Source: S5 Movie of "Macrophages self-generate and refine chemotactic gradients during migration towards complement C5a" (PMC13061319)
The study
The authors put mouse bone marrow-derived macrophages (BMDMs) in Insall chambers, where two wells are joined by a narrow bridge, and test how the cells move in response to the complement peptide C5a, a chemoattractant.

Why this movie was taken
It is the dose-response test. Four chambers are shown side by side, labelled from left to right No C5a (negative control), 0.3 nM, 3 nM and 30 nM C5a. In each chamber C5a starts at the same concentration everywhere, so no gradient is imposed. The top well contains BMDMs plus C5a; the bottom well contains the same C5a concentration without cells; the bridge lies between them. Per the methods, BMDMs were stimulated with LPS the day before chemotaxis experiments. Phase contrast, 10x objective, no fluorescent marker, 37 °C. One frame every 10 min; the printed clock runs from 00:00 to 08:00 h. Scale bar 200 µm.

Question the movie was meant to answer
Does the starting concentration of uniform C5a affect the cells' movement and distribution, and if so how?

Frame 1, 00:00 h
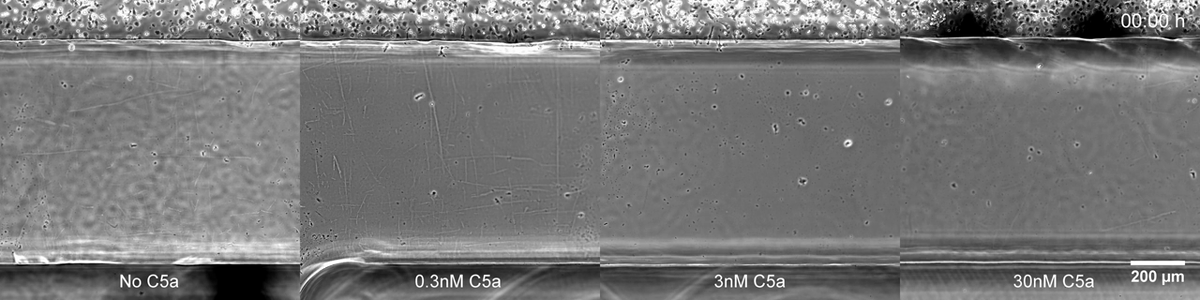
Macrophages are packed into the top well of each chamber, and their route out is a bridge leading to a cell-free well with the same C5a concentration. In other work, C5a binds the G-protein-coupled receptor C5aR1 on macrophages. Gi signalling then drives actin-based protrusion, and a cell steers when receptor occupancy differs between its two sides. Uniform C5a gives no such difference, so at first it should raise motility at most, without setting a direction. Macrophages can, however, internalise C5a with its receptor, and perhaps also degrade it outside the cell. A dense population might therefore deplete C5a locally and create a gradient rising toward the empty well. The four doses probe this: too little ligand may signal weakly or run out quickly, while a large excess could keep receptors saturated until enough is removed.

At 00:00 h no directed response is visible. Crowded, mostly rounded cells fill the top wells, while the bridges carry only scattered small, compact bodies, probably cells or debris carried over during loading. The 3 nM bridge starts with somewhat more of them, and this uneven start matters for later counts. No chamber shows an advancing front, so later entry onto the bridge must be judged against the no-C5a control, where random spreading alone may move cells outward.

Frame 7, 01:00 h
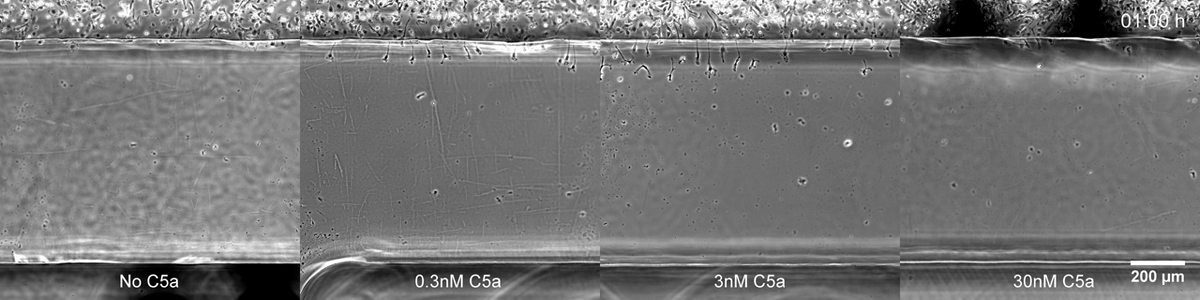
Macrophages at the well edge are now moving onto the bridge at 0.3 and 3 nM, while at 30 nM only a few have just emerged and the control shows no advance. The first cells emerge within 10 to 20 min. By 01:00 h they form a loose row, many elongated toward the empty well, roughly 50-100 µm out at 0.3 nM and 70-130 µm at 3 nM. Cells in the top wells also look more spread, including without C5a, so spreading alone does not explain the exit.

Because C5a began uniform, this outward bias fits the crowd depleting ligand around itself, leaving edge cells with more C5a ahead than behind. The gradient itself is not visible, and C5a-boosted random motility away from crowding remains possible. At 30 nM the few emerging cells stay within about 40 µm of the edge, so exit has begun but lags; removal has probably not yet brought C5a below receptor saturation. The scattered bodies on the bridges stay put, consistent with debris or inactive cells.

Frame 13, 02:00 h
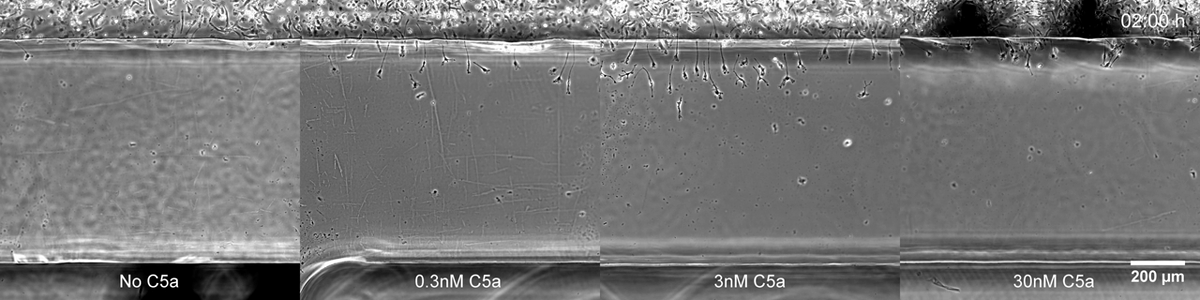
Macrophages are now leaving the well in all three C5a chambers, while the control shows at most an isolated cell at the well edge, so the early exit depends on C5a and not on crowding alone. At 3 nM most front cells advance from about 100 to 150-200 µm, with one leader near 250 µm and more cells following; at 0.3 nM fewer cells go, reaching about 150 µm. Many are elongated along the bridge with trailing tails toward the well, which indicates sustained polarity.

At 30 nM the few cells just outside the well at 01:00 h have become a small group reaching about 100 µm, so this dose lags but does not block exit.

The persistent advance fits cells carrying their own C5a sink forward, probably needing longer to bring 30 nM below receptor saturation. C5a-boosted random motility out of a crowd is less likely but not excluded.

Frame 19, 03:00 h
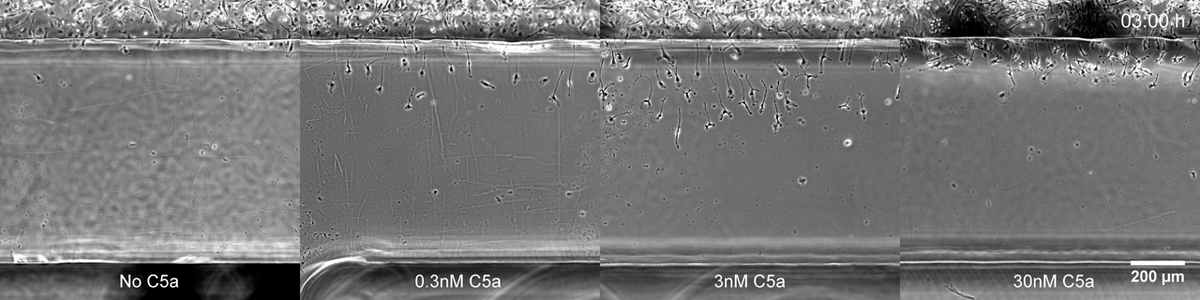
The three doses are now separating in a way that fits macrophages consuming a finite C5a supply. At 3 nM the front keeps advancing, with many cells 200-300 µm out and a leader near 350-370 µm, while more cells follow behind. At 0.3 nM few new cells leave, and the foremost ones advance more slowly, from about 150-160 to 180-245 µm, near 1-1.5 µm/min. Scarce ligand probably sets up a difference that a few edge cells can still steer by but that recruits little behind them.

At 30 nM recruitment accelerates. Some early emigrants lie sideways near the well, but by 03:00 h a dense band reaches roughly 100-130 µm, many cells trailing tails toward the well. One leader reaches about 215 µm, moving near 2.5 µm/min over the last 40 min. Removal has probably begun to lower C5a into the range where receptor occupancy can report direction.

One or two control cells also wander out, one to about 140 µm, so isolated exit needs no C5a, but a massed front does.

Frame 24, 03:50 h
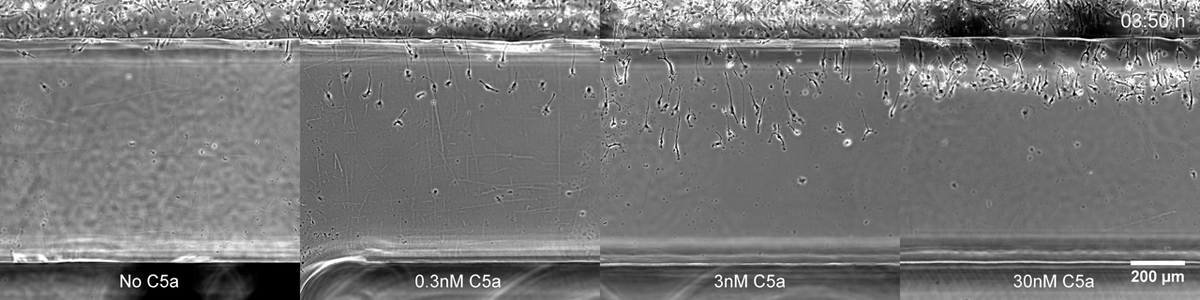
The 30 nM macrophages now move outward as a massed front. Its leading edge goes from about 110-130 µm to roughly 200 µm in 50 min, near 1.8 µm/min, while more cells follow from the well. The isolated leader gains only about 60 µm outward and drifts sideways as much, with a broad lamella rather than a stretched, polarised body, so the band is catching up with it. This fits a self-made gradient steepest at the crowd: a lone cell ahead probably sits in nearly saturating C5a and steers poorly.

At 3 nM, the foremost cell slows to near 410 µm while those behind close up, gathering many elongated cells into a loose front at roughly 300-400 µm. At 0.3 nM a few cells continue to 280-300 µm with little recruitment, so migration is weak but still outward. The control still forms no front. Crowding pressure could contribute to the dense 30 nM advance, but it does not explain the 3 nM cells' persistence when well spaced.

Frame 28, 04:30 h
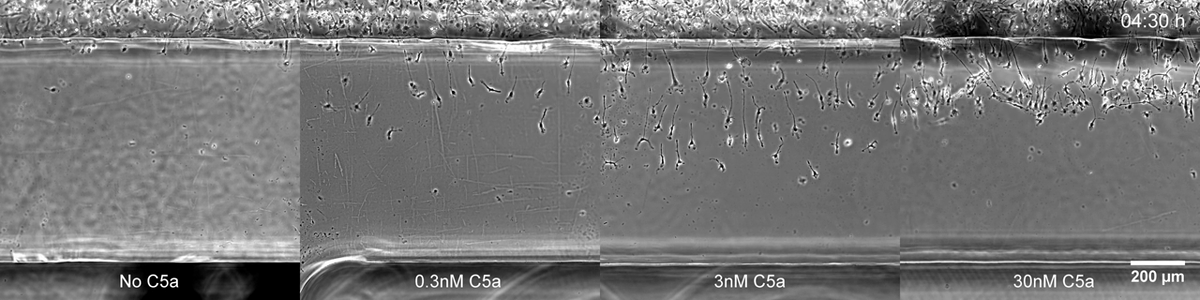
The 30 nM macrophages keep advancing as a dense band, whose edge goes from about 200 to 260-280 µm, roughly 1.5 µm/min. The lone leader ahead of it drifts about 50 µm sideways with almost no outward gain. Once the band closes in, it starts moving outward again among the front cells. That is what a gradient made by the crowd's own C5a removal predicts, though contact with neighbours could also orient it, and this is a single cell. Behind the edge, cells cling together and stretch long tails toward the well, so adhesion and contact probably also shape the band.

At 3 nM the front regains speed and changes leader: the former leader and its nearest companions move to about 440-475 µm, and a cell from behind passes them, going from about 345 to 500 µm at nearly 4 µm/min. It is well spaced and polarised, so crowding pressure cannot easily drive it; it probably still finds a clear C5a difference to steer by.

At 0.3 nM two cells reach about 350 µm while others turn or linger, consistent with a weak cue that few cells follow. The control remains without a front.

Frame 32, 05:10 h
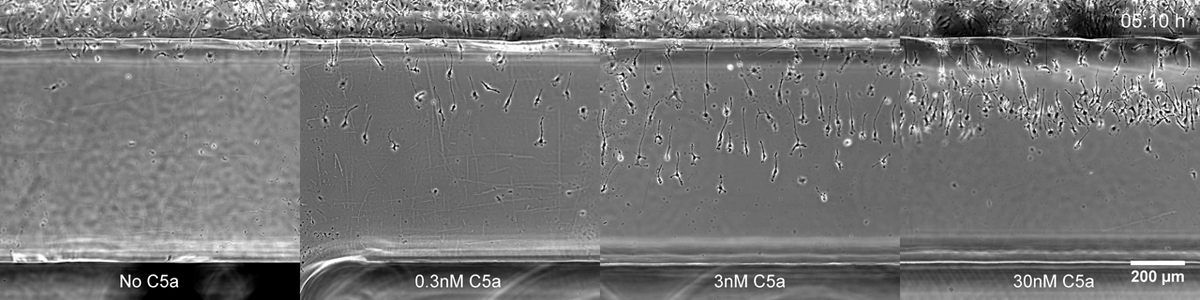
Macrophages at 30 nM still advance as a band, which fits a self-made gradient that travels with them. Its edge goes from about 260-280 to 320-340 µm, near 1.5 µm/min, leaving a sparse zone of tailed followers next to the well. Cells that lay linked across the bridge separate and align outward, so contact no longer disrupts their polarity much. Two front-runners roughly 60 µm ahead keep pace, one also veering sideways, so a usable C5a difference probably extends some way beyond the band.

At 3 nM the foremost cell gains about 95 µm and reaches roughly 595 µm, and another reaches 550 µm, all still well spaced. The leader's speed, about 2.4 µm/min, suggests ample C5a ahead.

At 0.3 nM several of the most advanced cells move 45-60 µm outward, the leader reaching about 400 µm, while others linger: the cue recruits few cells but still steers those on the bridge. The control shows no comparable advance, though more of its cells now sit within about 75 µm of the well.

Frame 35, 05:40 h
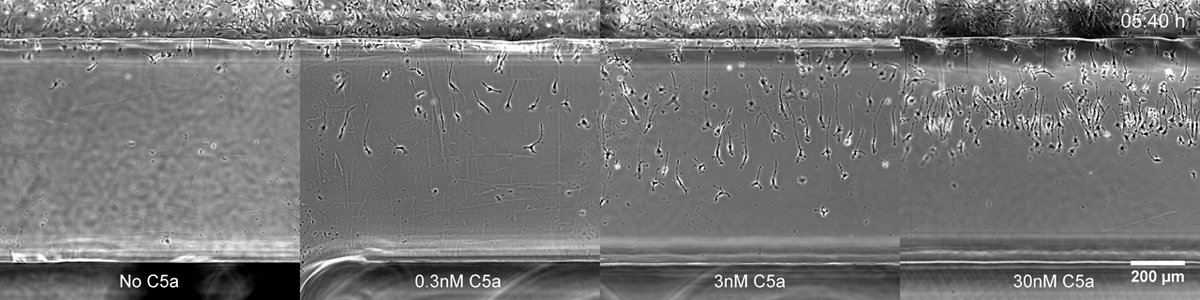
The 30 nM macrophages still travel as a self-organised band, while cells beyond it lose direction. The band edge moves about 50 µm outward, to roughly 360-380 µm (near 1.6 µm/min), and followers keep emerging behind. Of the two front-runners, one stalls after about 20 µm and the other bends sideways with a broad lamella. They did not keep pace, so the usable C5a difference probably fades sooner ahead of the band than I suggested. Another cell breaks from the edge at over 2 µm/min and nearly draws level.

At 3 nM, the leader gains about 50 µm, to roughly 645 µm, but nearly stops in the last 10 min with several competing protrusions. Others behind it gain 20-50 µm. The slowing may reflect a shallow gradient so far ahead, or only a pause.

At 0.3 nM, the leader stalls and turns, while three others gain 35-45 µm, two drawing level near 400 µm, and new cells gather just outside the well. Control cells also thicken along their well edge, so part of this late exit needs no C5a. One control cell crawls onto the bridge from the opposite, nominally empty well, at about 2 µm/min.

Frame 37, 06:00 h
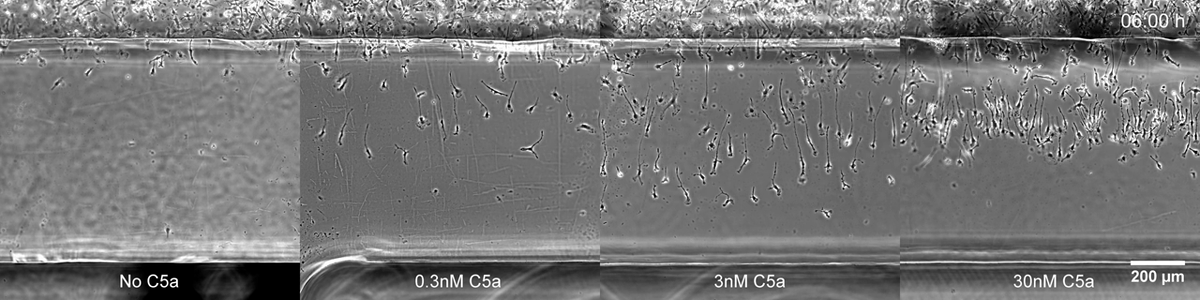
The 3 nM front is closing up on its leader, which fits cells beyond the steepest part of a self-made C5a gradient losing direction. The leader barely moves, staying near 645 µm and repeatedly reshaping its protrusions, so its slowdown was more than a brief pause. Several macrophages behind it remain polarised and gain 20-55 µm, so they probably still sense a usable C5a difference.

At 30 nM the band stays cohesive but slows slightly, advancing about 25-30 µm to roughly 390-410 µm. Some edge macrophages converge and touch as they advance, one gaining about 45 µm, so contact probably shapes the front as well. The sideways front-runner points outward again, gains about 20 µm and stays ahead. More elongated cells line up outward near the well, so recruitment continues behind the band.

At 0.3 nM the foremost cells gain at most about 25 µm, near 410-430 µm, consistent with a weak cue. Next to the wells, fresh cells collect at 0.3 and 3 nM, and control cells spread to about 100 µm, a loose fringe rather than an advancing front.

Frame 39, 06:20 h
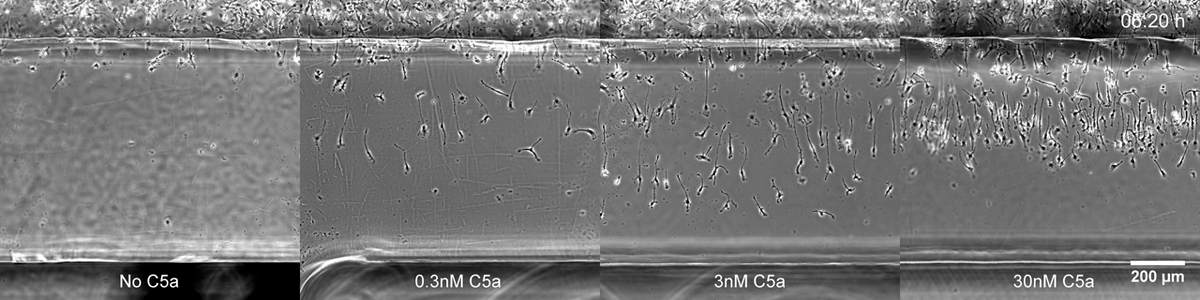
The 3 nM macrophages are drawing level with their leader, which supports the idea that cells too far ahead of the crowd lose a directional cue. The leader stays near 650 µm and stretches sideways across the bridge. Most cells behind it remain polarised outward and gain about 25-50 µm, and one comes nearly level. Local C5a removal by these arrivals might restore a steering difference for it, but it has not turned outward yet.

At 30 nM the band advances another 20-30 µm, to roughly 420-440 µm, so the slight slowdown I noted has not deepened. Cells in its middle catch up, many still trailing tails toward the well. Fresh emigrants leave the well edge, some clumped and rounded, so recruitment continues without uniform polarity.

At 0.3 nM one foremost cell gains about 40 µm and overtakes a three-armed neighbour that stays put, probably unable to settle on one front. In the control and at 0.3 nM, short, variously oriented cells keep filling the margin near the well, as expected of undirected spreading.

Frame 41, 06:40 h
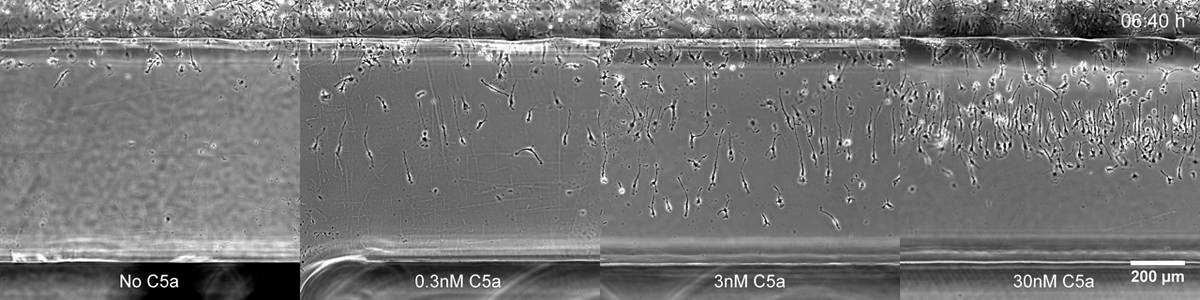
The 3 nM leader is polarising outward again as others draw nearly level. It pivots from lying across the bridge to an elongated body pointed toward the empty well, and its front gains roughly 30-35 µm. The timing fits arriving neighbours removing C5a behind it and restoring a steering difference, although the nearest level cell is some 200 µm to its side, and a chance turn in one cell could look the same. Other foremost cells gain about 20-50 µm and stay well spaced. Far behind them, a second row of cells now lines the well edge without a common direction.

At 30 nM the band advances another 25-35 µm, to roughly 450-470 µm, with a few polarised cells just ahead. Near the well, the clump of rounded emigrants loosens, and several cells move outward, some trailing tails, so their disorder was temporary. They probably still sense a usable C5a difference behind the band.

At 0.3 nM, two elongated cells gain about 40 µm, while the three-armed cell loses an arm without advancing. Control cells spread to about 100-150 µm but form no front.

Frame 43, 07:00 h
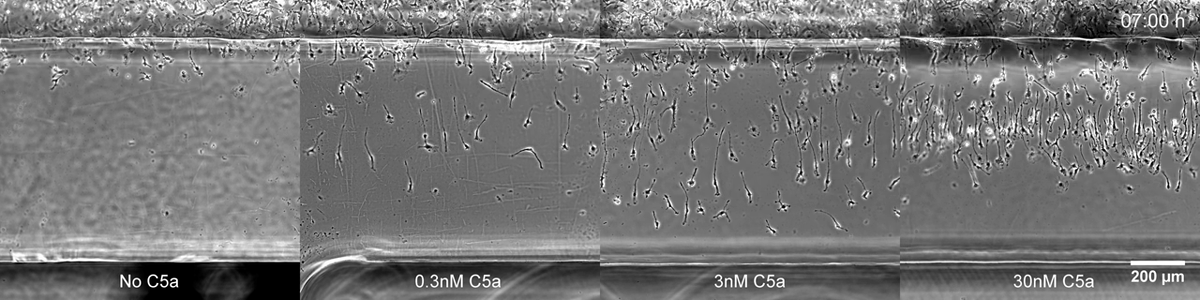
The 30 nM macrophages keep advancing as a band while the few cells just ahead of it move unequally. Many edge cells gain roughly 20-40 µm, taking the front to about 470-500 µm. Of two outward-elongated front-runners, one gains only about 10-15 µm and another about 50 µm; a broad, flattened one gains about 40 µm, so shape does not predict speed here. Some edge cells gather in contact, so adhesion may slow them locally. Elongated emigrants still follow behind.

At 3 nM, the leader gains only about 15 µm, so it has regained orientation but not sustained speed. A neighbour gains about 40 µm and passes it, coming within about 120 µm of the empty well; others gain 20-45 µm. Near the populated well, the late-leaving cells are accumulating, short and branched in many directions. The front has probably left little C5a for them to steer by.

At 0.3 nM, the foremost cell gains about 35 µm and one far behind about 55 µm, while most others barely move and more cells crowd the well edge. The control fringe thickens without becoming a front.

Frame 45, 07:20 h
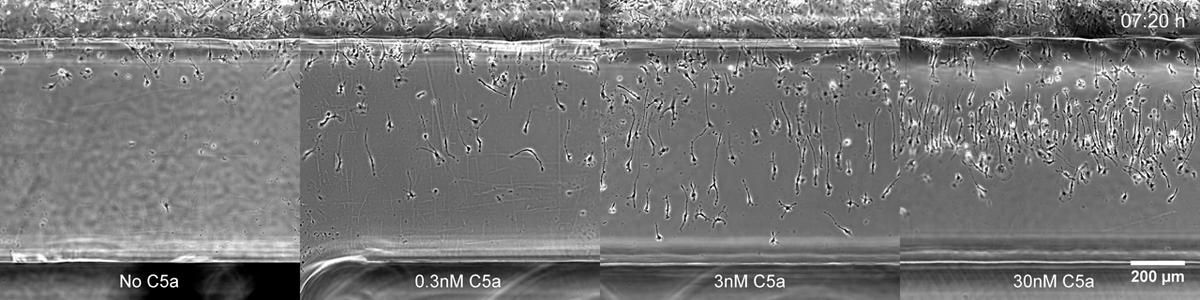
The 3 nM macrophages regain speed near the end of the bridge, so the compression of their front was not permanent. The cell that passed the old leader gains about 35 µm and a tailed cell farther along the front about 50 µm, bringing them within roughly 85-95 µm of the empty well; the old leader gains only about 20 µm. Branched cells just behind barely advance. The foremost cells probably regain a usable C5a difference as the crowd depletes ligand behind them, although a pause simply ending would look similar. The late, disordered cells near the populated well keep multiplying in number on the bridge by further exit.

At 30 nM, several edge cells advance about 25-35 µm, one with a broad lamella and a long tail, so wide protrusion and directed movement coexist. The band stays dense, but its edge is more ragged. Some emigrants near the well have rounded up, perhaps losing adhesion.

At 0.3 nM the foremost cells gain about 25-30 µm, so weak steering persists. In the control, the lone cell that crawled in from the opposite well continues about 30 µm toward the populated well, showing that single cells can migrate persistently without C5a.

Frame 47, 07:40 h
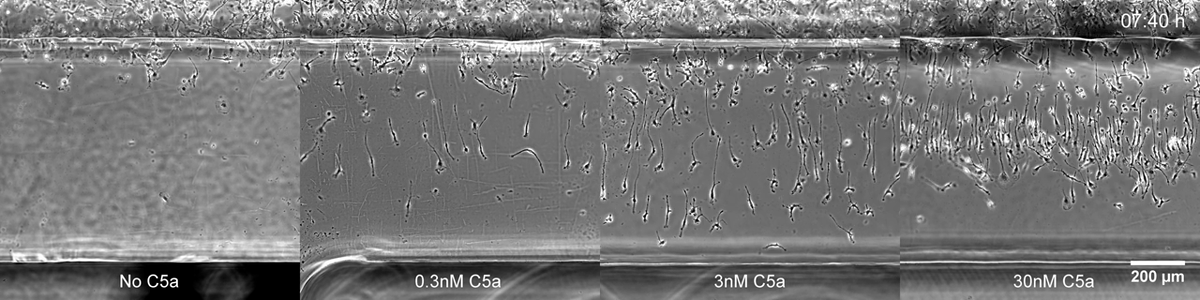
The foremost 3 nM macrophages slow again near the end of the bridge, so the speed-up I described was short-lived. The front cell gains only about 20 µm and ends as a crescent lying across the bridge, roughly 65 µm from the empty well. Its neighbours gain about 15-20 µm. Some polarised cells behind gain 30-50 µm, so the front closes up again. A few leaders may not remove C5a as fast as the nearby well resupplies it, leaving little difference across each cell, but the bridge's edge could also deflect them. Behind, the late-leaving cells now form a clumped, disordered zone to about 200 µm from the populated well.

At 30 nM the band advances about 20-30 µm, with several front-runners stretched diagonally or sideways ahead of it. Rounded emigrants near the well re-spread and move outward by about 30-50 µm, so that rounding was not lasting detachment.

At 0.3 nM, the foremost cell resolves its branches into one elongated axis and gains about 50 µm, while many others barely move. In the control, one isolated cell keeps drifting toward the populated well while another drifts outward, consistent with undirected motility without C5a.

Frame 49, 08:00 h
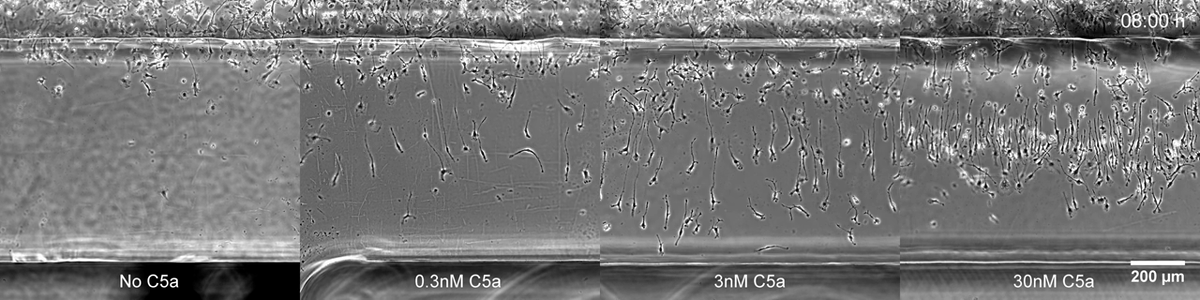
The 30 nM macrophages keep their collective advance to the end. A follower crosses the gap behind the band at about 3 µm/min and joins it, while many band cells gain 25-55 µm. Directed movement behind the front fits C5a still rising outward there. Some isolated front-runners lie out of focus, but one still moves about 50 µm outward, so they have not simply stopped.

At 3 nM, the foremost cell stays crosswise near the bridge's end while a tailed neighbour gains about 25-30 µm and draws level; several polarised cells behind gain 40-50 µm. No leader has entered the empty well. Close to the populated well, the second population is now dense yet unaligned, like the control fringe. In Dictyostelium, cells behind a depleting wave are likewise undirected (PMC4794234). The foremost 0.3 nM cell gains about 35 µm and forks again, with many late cells crowding the well edge.

Over eight hours, dose sets both distribution and timing: few far-travelled responders at 0.3 nM; early, far, well-spaced migration at 3 nM; a delayed, dense band at 30 nM. This supports self-made gradients from C5a depletion, with higher doses taking longer to clear, but C5a itself was not measured.

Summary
LPS-primed macrophages appear to turn uniform C5a into a directional cue, probably by removing it faster where they are crowded, so that edge cells find more ligand toward the empty well. By 01:00 h they leave the well at 0.3 and 3 nM, with only a few just emerging at 30 nM, and by 02:00 h they leave at all three doses. At 3 nM, well-spaced, elongated cells advance early, reaching about 410 µm by 03:50 h and 645 µm by 05:40 h. Leaders then stall, are passed and restart, ending near the bridge's end. At 0.3 nM few cells are recruited, and while many linger, a few keep migrating far along the bridge. At 30 nM exit lags, but after 03:00 h a dense band forms. It travels at about 1.6 µm/min until 05:40 h, then about 1.3 µm/min, passing 500 µm by 08:00 h with a sparser zone behind it. From about 05:40 h a second, disordered population accumulates next to the well at 0.3 and 3 nM. Without C5a, cells slowly spread near the well in a similar fringe without forming a front. Saturated receptors probably explain the delay at 30 nM; models and Dictyostelium experiments show the same delay at saturating attractant (PMC4794234). Contact and adhesion may help shape the band.

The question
Yes: the starting dose changes how many macrophages migrate, when they leave and how they distribute. The 03:50 h frame shows 3 nM cells far ahead while 30 nM cells are still close to the well. The 05:40, 07:00 and 08:00 h frames contrast sparse far-travelled responders at 0.3 nM, cells spread over most of the bridge at 3 nM and a compact band at 30 nM, against a control with no front. The movie answers clearly for distribution, but only partly for how it arises. C5a is not visible, each dose is one chamber, starting cell numbers differ slightly, the late fringe near the well also grows without C5a, and C5a-boosted random motility is not formally excluded.

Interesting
1. Cells too far ahead lose direction. The early 30 nM front-runner drifted sideways until the band closed in, and the 3 nM leader stalled from 05:40 h and repolarised by 06:40 h as others drew nearly level. Crowd-made gradients may keep groups together. Moderately sure of the pattern, less of the cause, because few cells show it and one 3 nM cell ran ahead at nearly 4 µm/min before 04:30 h. Test: track distance from the crowd against directionality, or use a C5a analogue the cells cannot degrade or internalise.

2. Followers behind the 30 nM band still move outward, some at about 3 µm/min around 08:00 h. Residual C5a could still rise toward the band, or the cells could relay a secondary attractant. Fairly sure of the movement, unsure of the cue. Test: image labelled C5a, or block candidate relays such as leukotriene B4.

3. Late leavers at 3 nM pile up within about 220 µm of the well, branched in all directions, while cells farther out align with the bridge. The front may have used up the C5a behind it, leaving these cells to spread much as the control does. Sure of the two populations, moderately of the cause. Test: add C5a back late, or image the remaining C5a behind the front.

